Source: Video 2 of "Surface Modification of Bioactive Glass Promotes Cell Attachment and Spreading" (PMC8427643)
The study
The authors culture mouse embryonic fibroblasts (MEFs) on two bioactive glasses, silicate-based S53P4 and phosphate-based Sr50. Each glass is untreated, surface-treated (WBS: washed in basic Tris buffer, pH 9, then silanized with APTES), or surface-treated and precoated with fibronectin (WBS-Fn). They test how the surface affects cell adhesion, shape, movement and division.

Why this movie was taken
It is one of six time-lapse videos, one per glass and condition; this is S53P4-WBS, with no fibronectin precoat. The medium contains 10% serum. Cells were given 2 h to attach before imaging on an EVOS FL Auto microscope (20× objective) for 12 h. It is a single panel of greyscale transmitted-light images with no fluorescent marker. The file has 35 frames; no clock is printed and the frame interval is not stated (about 20 min if the frames span the whole 12 h evenly). Scale bar 50 µm. The paper does not identify the bright streaks in the background.

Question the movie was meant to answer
How do fibroblasts attach, change shape, move and divide on surface-treated S53P4 glass over 12 h?

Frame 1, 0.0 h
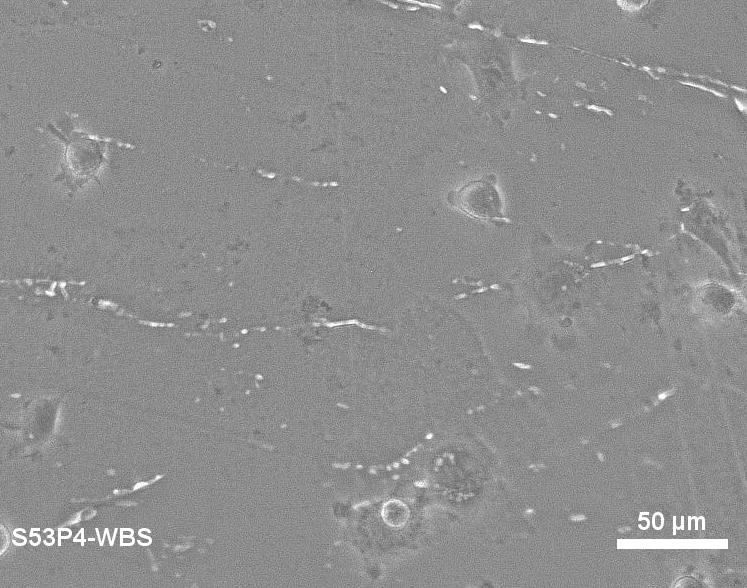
These mouse embryonic fibroblasts are converting first contact with the glass into spread, traction-bearing adhesion. S53P4 is a silicate glass that releases ions. Here its surface carries APTES, whose amines are largely positively charged at culture pH and probably help capture fibronectin and vitronectin from the serum, since no fibronectin was precoated. In fibroblasts generally, integrins bind such proteins and cluster into adhesions, while actin polymerization pushes out lamellipodia and myosin II pulls against the anchored points. Cycles of protrusion and rear release move the cell, and dividing cells round up and then respread. The movie tests how well this surface supports those steps; adhesions and adsorbed proteins are not labelled.

About 2 h after seeding, the cells are sparse and at different stages of attachment. Some remain thick and compact with a bright halo, one of them sending out short processes and another roughly triangular with small lobes at its corners. Others have already flattened into faint, thin sheets, including one with granules clustered in its central region, so the surface already permits spreading. A small refractile sphere lies over or beside a flat cell; it could be a poorly attached, mitotic or dying cell. The bright streaks are unidentified, possibly surface defects, and I do not read them as cell processes.

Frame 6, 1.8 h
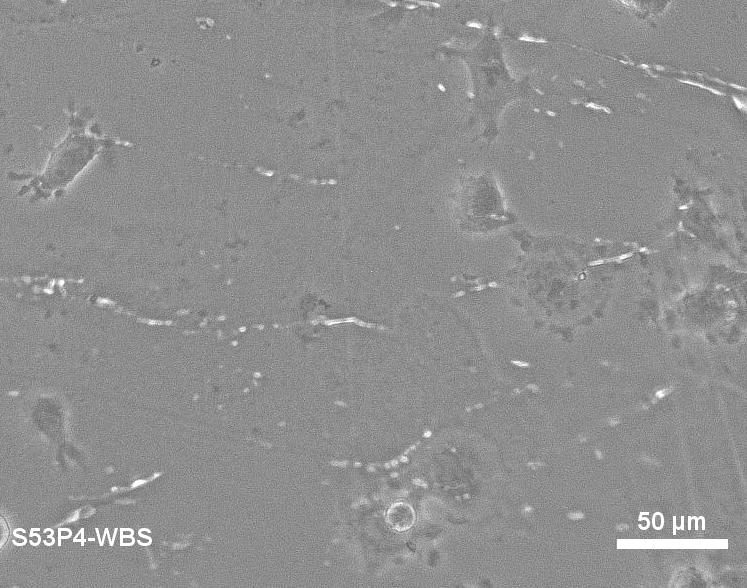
The fibroblasts are moving from attachment to spreading and polarization, so the serum-conditioned surface gives them enough grip without precoated fibronectin. The compact cell at the right loses most of its halo by about 0.7 h and flattens into a broad, irregular sheet. The triangular cell flattens more slowly. The compact cell at the upper left stays bunched for about an hour while its processes change, then stretches between lobed ends, probably as protrusions on opposite sides gain adhesions.

The flat cell near the top draws into a star with concave edges between its arms. In other fibroblasts, this shape arises when actomyosin tension pulls the margin inward between anchored points. The broad central cell instead keeps remodelling dark patches around its rim, probably ruffling lamellipodia, with little net travel.

The refractile sphere stays round without dividing, making ordinary mitosis less likely than a poorly attached or dying cell. The streaks stay fixed as cells move, supporting surface features.

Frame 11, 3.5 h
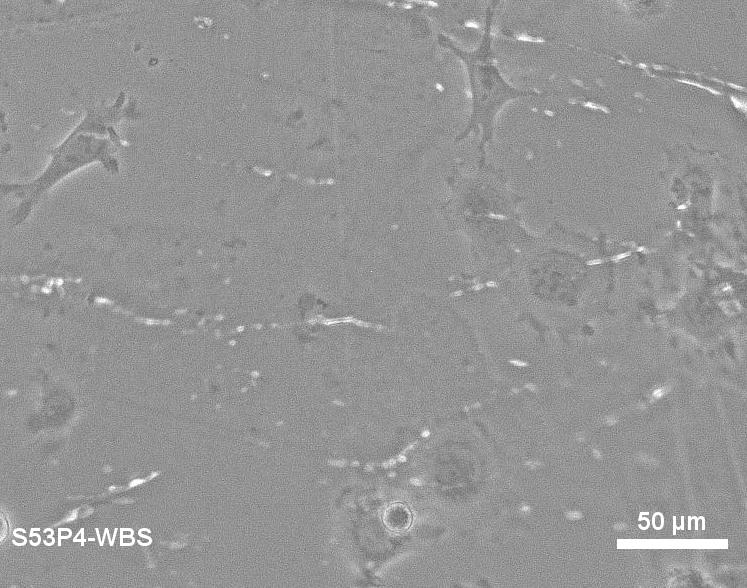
The fibroblasts now diverge between drawn-out, tensioned shapes and broad sheets, so the surface supports both firm anchorage and continued spreading. The upper-left cell lengthens toward the lower left, first as one tapering process, then with a forked tip by 3.5 h, while its opposite end keeps several lobes. Both ends probably hold adhesions, with actomyosin stretching the body between them. The star-shaped cell's arms lengthen and its body narrows, consistent with protrusion at the tips and tension along its concave edges.

The triangular cell loses its halo by about 2.1 h and becomes a thin sheet close to the broad central cell, whose rim keeps remodelling while its granular centre stays nearly in place. The small lower-left cell withdraws its tail between 1.8 and 2.1 h, briefly becomes a spindle near 3.2 h, then flattens. Its grip or polarity is probably still unstable.

The refractile sphere persists undivided as the flat cell beneath it reshapes, further weakening the mitosis reading.

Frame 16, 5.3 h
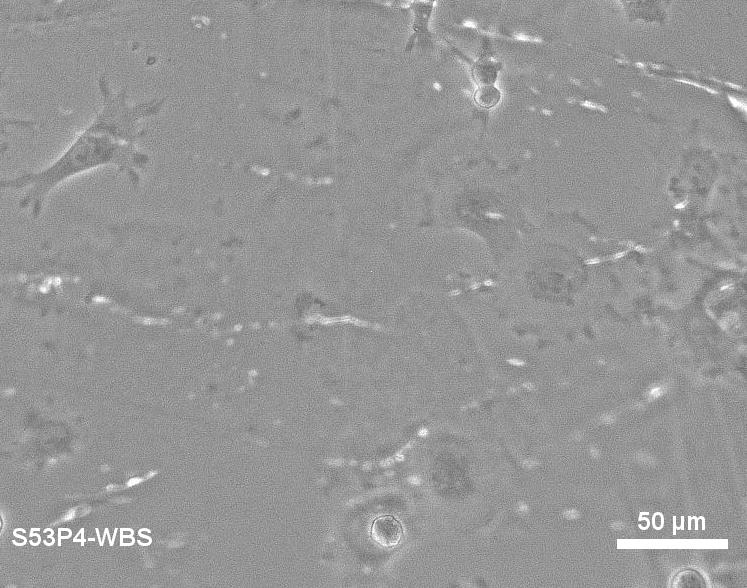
The star-shaped fibroblast enters mitosis and divides, so this surface supports the cell cycle as well as anchorage. It is still drawn out at 4.2 h, has rounded by 4.6 h, and becomes two abutting rounded lobes by 5.3 h, placing cleavage after 4.9 h. In fibroblasts generally, rounding couples adhesion disassembly to a stiffening actomyosin cortex, and a contractile ring then pinches the cell. Thin strands remain along its former arms, probably retraction fibres. The lobes align with the former long axis, consistent with such fibres orienting the spindle, though neither spindle nor chromosomes are visible.

The fibroblast at the lower right edge also compacts, becoming round and bright-rimmed by 5.3 h; it may be entering mitosis, but detachment is possible. The upper-left cell fans finger-like protrusions from its right end and its body shifts that way by about 10 µm while its opposite end stays anchored. The flat cell below the dividing one gains a smooth concave edge, suggesting rising tension. The older refractile sphere draws out into a pear shape at 3.9 h, then rounds up again by 4.6 h without dividing, so it is probably a living cell that tried to attach and failed.

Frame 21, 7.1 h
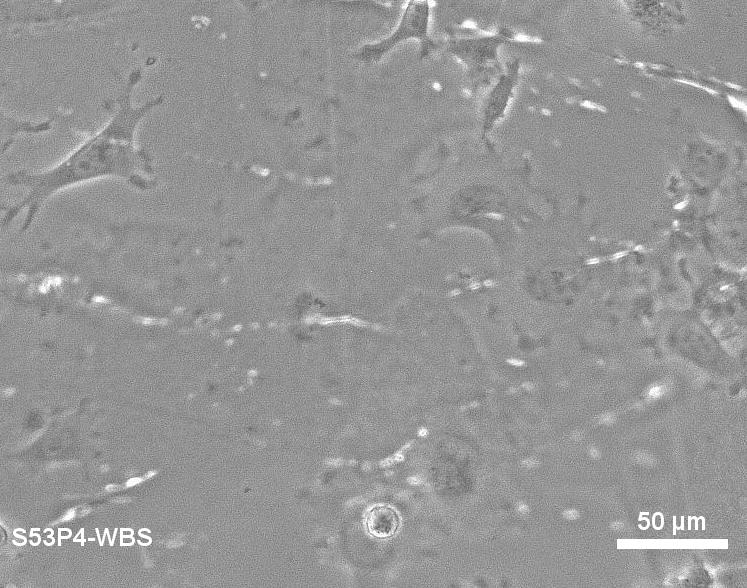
The two daughters finish separating and rapidly regain adhesion, confirming that the earlier rounding was a productive division. Both lose their bright rims by 5.6 h. By 6.0 h the lower one is elongating and the upper one flattening; by 7.1 h they are a tapered spindle and a thin, roughly triangular sheet, still close together. As cortical tension falls after mitosis, integrin adhesions and protrusive actin probably rebuild, perhaps guided by the retained strands, as in other cultured cells, where daughters respread along retraction fibres (PMC7614879).

The rounded cell at the lower right edge loses its smooth outline from 6.0 h and becomes dark and irregular with a bright cleft at one side, so it is probably respreading. Whether it divided is unclear because the frame cuts it off.

The upper-left fibroblast replaces its fan of fingers with fewer, longer arms joined by concave edges, consistent with some protrusions stabilizing under actomyosin tension while others retract. The cell at the top edge extends a new foot leftward from about 6.0 h. The refractile sphere moves about 10 µm by 6.7 h and back by 7.1 h, uncovering a rounded, nucleus-like outline in the flat cell beneath. It stays undivided, consistent with weak attachment.

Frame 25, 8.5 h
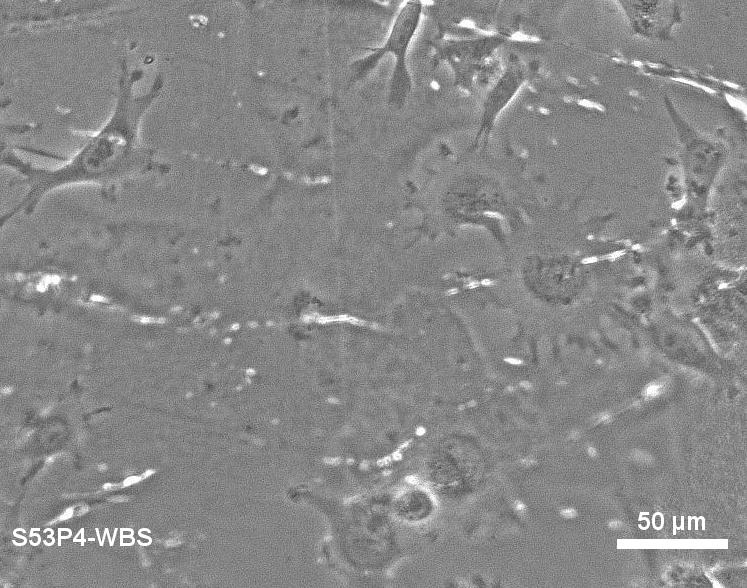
The fibroblasts keep testing new adhesion sites while tension sorts which ones last. The cell at the top edge first reaches left, spreads several fingers by 7.8 h, then keeps two long feet by 8.5 h, probably those with the firmest adhesions. The upper-left cell withdraws its lower right lobe and narrows around a thicker body, suggesting contraction between its remaining anchors. Near the right edge, a flat cell draws out a long pointed arm. The broad sheets instead develop radial dark ridges near their rims, probably ruffles or folds rather than travel, although sharper contrast also makes them easier to see.

The daughters stay close together; the spindle-shaped one now has a broad end and a tapered tail, so it is probably polarizing.

The long-lived refractile sphere changes abruptly after 8.1 h, losing its bright double rim and shifting toward the granular central cell. It may be starting to attach, being carried by the flat cell beneath, which extends a new arm, or dying; no division is visible.

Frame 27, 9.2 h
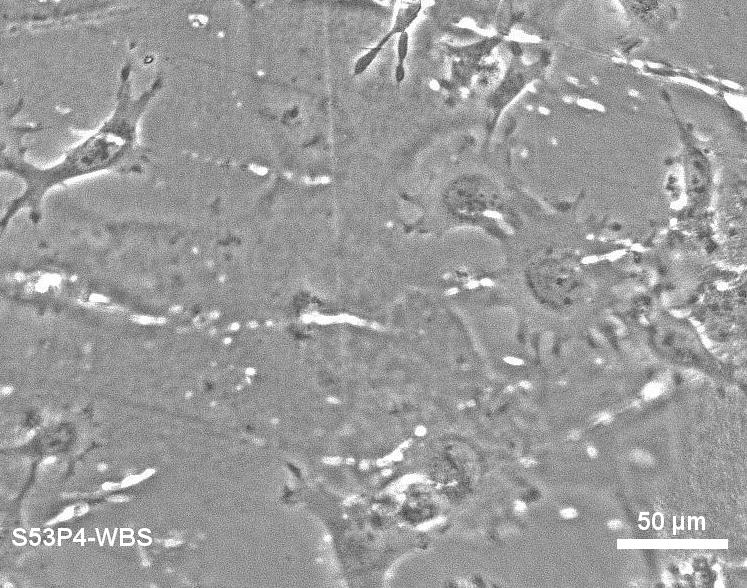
The long-suspended fibroblast gains a foothold while several neighbours pull their margins in between surviving anchors. The former sphere loses its round outline by 8.8 h, becoming a granular oval, and by 9.2 h is an irregular, thick-edged body wedged between the flat cell beneath it and the granular central cell. It stays in one coherent piece, so late attachment and spreading is more likely than breakdown; no division is visible.

The top-edge cell draws its body toward the edge of view while its two feet thin into beaded strands with swollen tips, and one shortens. Both now behave like trailing tails whose adhesions outlast the body's retreat. The upper-left cell loses a side process after 8.8 h and narrows. The right-edge cell pulls in its pointed arm by 8.8 h and has put it back, thinner, by 9.2 h, so protrusion and retraction still alternate.

The two broad central sheets show smooth, concave edges running to pointed corners, clearest at 9.2 h. Myosin II tension on fewer adhesions could explain this, but the fixed surface streaks sharpen just as strongly, so clearer edges do not show that tension has risen. The daughters remain close, the spindle-shaped one sprouting a lobe at its broad end.

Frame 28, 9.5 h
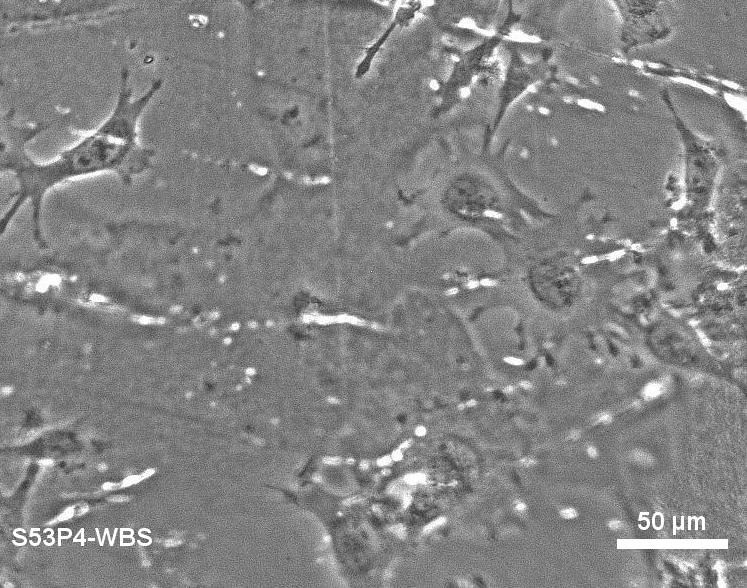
The fibroblasts keep shortening poorly held processes while putting out new protrusions, so the retractions near 9.2 h have not become general detachment. The top-edge cell loses one of its two beaded strands and keeps a single thin one, as expected if a trailing adhesion released. The lower-left cell withdraws its right-hand branches and becomes more elongated. The upper-left cell instead lengthens a lower process and forms a small lobe on its right side.

The upper broad sheet draws into more distinct pointed arms, consistent with continued myosin tension. Its neighbour's lower rim bulges outward, with dark patches along a curved front, probably ruffling lamellipodia. Both daughters now taper toward the broad sheet below them, suggesting that they are polarizing; their darker look comes with a darker image overall and is not evidence of thickening.

The former sphere's cell is becoming elongated, its granular body lying between bright, straightening edges beside the granular central cell, so it is spreading next to the tapered cell at its lower left. The nucleus-like region at that cell's lower end is its own, already visible while the sphere still sat above it. A second rounded patch is emerging where the sphere used to lie; it could be another nucleus or a thick fold.

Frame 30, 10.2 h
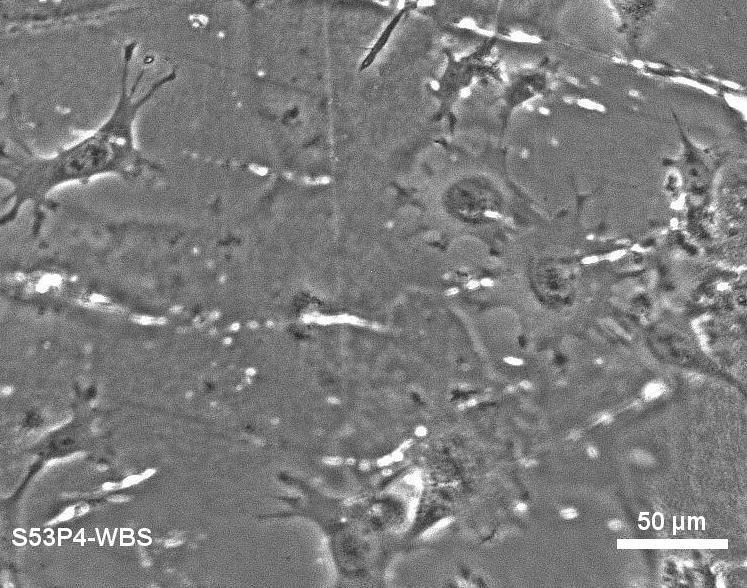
The fibroblasts are re-choosing their direction of protrusion, pulling in old processes while extending new ones from still-anchored bodies. The lower-left cell contracts at 9.9 h, then by 10.2 h sends a new branched process upward and draws out diagonally, so its polarity has turned. The upper-left cell shortens its lower processes while its forked upper arms lengthen and thin between swollen, probably adherent tips.

The right-hand daughter pulls its body back into a compact mass, leaving a thin tail toward the broad sheet below. Probably its tail adhesion outlasted the contraction. Its sister shortens into stubby feet; neither rounds for mitosis. The lower broad sheet pushes out a knob-tipped process that becomes branched, while its nucleus-like centre stays put, so its margin explores without moving the cell.

The former sphere's cell is now a thick, granular spindle with two bright, straight edges, lying between the tapered cell and the granular central cell. A cell that stayed round for about 8 h has therefore attached and polarized within about 2 h, which rules against its having died. The tapered cell beside it sprouts several fingers. Besides the nucleus at its lower end, it shows a second rounded, nucleus-like region next to the new spindle; a binucleate cell or a thick fold would both fit.

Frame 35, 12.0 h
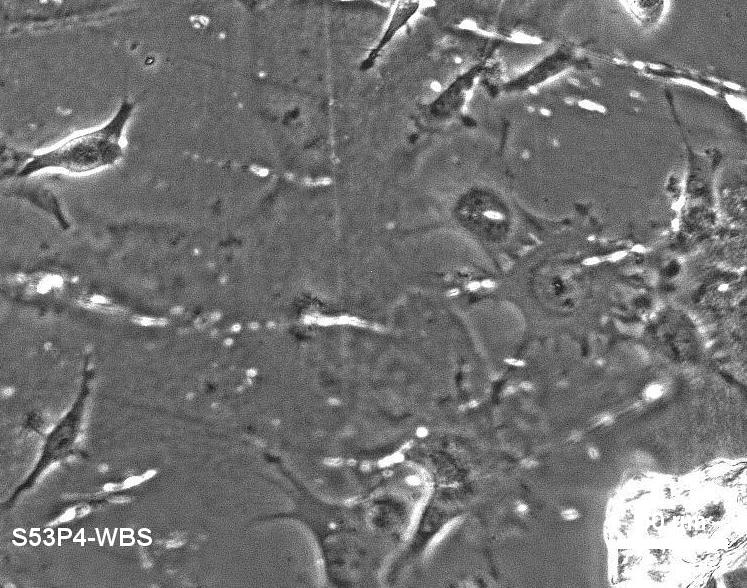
The fibroblasts end the movie polarized but largely in place, with many trading several short protrusions for one main axis. By about 11 h the lower-left cell is a taut diagonal spindle, and both daughters have drawn out into roughly parallel spindles, so the division yielded cells able to re-polarize. The former sphere's cell lengthens too, sending a tapering process downward from its thick spindle body. The bottom tapered cell replaces its fingers with one long process above a concave edge, consistent with myosin tension on fewer anchors.

The upper-left cell is probably entering mitosis. Its nucleus is a clear oval with dark, nucleolus-like bodies until 11.3 h. By 11.6 h the oval outline has gone and only scattered grains remain, while a neighbour's nucleus stays sharp; by 12.0 h the cell has pulled in its arms and thickened into a bright-rimmed spindle. Loss of an adhesion under tension could also shorten it, but would not explain the nuclear change. Its retreat exposes a second cell at the field edge, whose granular body appears by 11.6 h and which keeps the lower process. The upper-right edge cell also compacts from 10.9 h; mitosis or detachment cannot be separated. The broad sheets keep ruffling in place.

The large bright mass appearing only at 12.0 h, at the lower right, is too sudden for cell growth; it is probably drifting debris or a detached cell clump.

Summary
The fibroblasts grip this serum-exposed glass, probably through integrins on adsorbed serum proteins; silanizing S53P4 is known to leave protonated amines on its surface (PMC8441970). They change shape as protrusion competes with actomyosin tension. Neither adhesions nor myosin is labelled.

At 0 h (about 2 h after seeding), cells range from compact to flat. By 3.5 h most compact cells have spread into broad sheets or drawn-out shapes. The star-shaped cell rounds by 4.6 h, divides between 4.9 and 5.3 h, and its daughters respread by 7.1 h. A refractile sphere that stays round for about 8 h then attaches, becoming a thick spindle by 10.2 h. Many cells retract some processes from about 8.5 h while new ones keep appearing. The lower-left cell turns its axis near 10.2 h. By 12.0 h several cells are spindles, the daughters included, while the broad sheets remain.

The upper-left cell loses its nuclear outline by 11.6 h and compacts by 12.0 h, probably entering a second mitosis. The upper-right edge cell also compacts late, with unclear fate.

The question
The movie answers this partly. Fibroblasts clearly spread (0.0 to 3.5 h) and stay anchored without precoated fibronectin, although serum could supply it. Attachment is not synchronous: one cell spreads only after about 8 h. Shape changes are clear: broad sheets, a star and branched cells, then several spindles (3.5, 8.5 and 12.0 h). Movement is mostly local remodelling and re-polarization; the cell bodies that could be followed end within about 25 µm of where they began, though some cells enter or leave view. One complete division is shown (4.6 to 7.1 h), one more is probably starting at the end, and other roundings are unresolved. First attachment of most cells preceded imaging. With few cells in one field, the movie gives no rates and cannot show what surface treatment or missing fibronectin changes. That needs comparison with the other five movies, and more fields.

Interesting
1. The nuclei of the two broad central cells stay nearly in place for 12 h, ending within about 6 µm of their starts, while their margins ruffle. Adhesion around the whole rim may block polarization. I am confident of the behaviour, not the cause. Test: track nuclei while imaging paxillin and actin, and vary fibronectin density.

2. The refractile sphere sits over a flat cell for about 8 h, briefly turns pear-shaped at 3.9 h, then spreads beside that cell from 8.5 h into a spindle by 10.2 h. It may have lacked access to the glass, or needed time to gain adhesion; I am fairly confident that it spread, not why it waited. The flat cell also shows a second nucleus-like region, which could be a binucleate cell or a fold. Test: nuclear and membrane labels, confocal stacks, and paxillin imaging beneath late attachers.

3. Concave edges and process loss look more common from about 9 h. Ion release or pH change from the glass could raise contractility or weaken adhesions, but confidence is low: fixed surface streaks also gain about fourfold in contrast between 6 and 12 h, so fine edges simply become easier to see. The star cell already had concave edges by 1.8 h. Test: hold focus and illumination constant, measure pH and ions, exchange the medium, inhibit myosin II, and compare cells on inert glass.

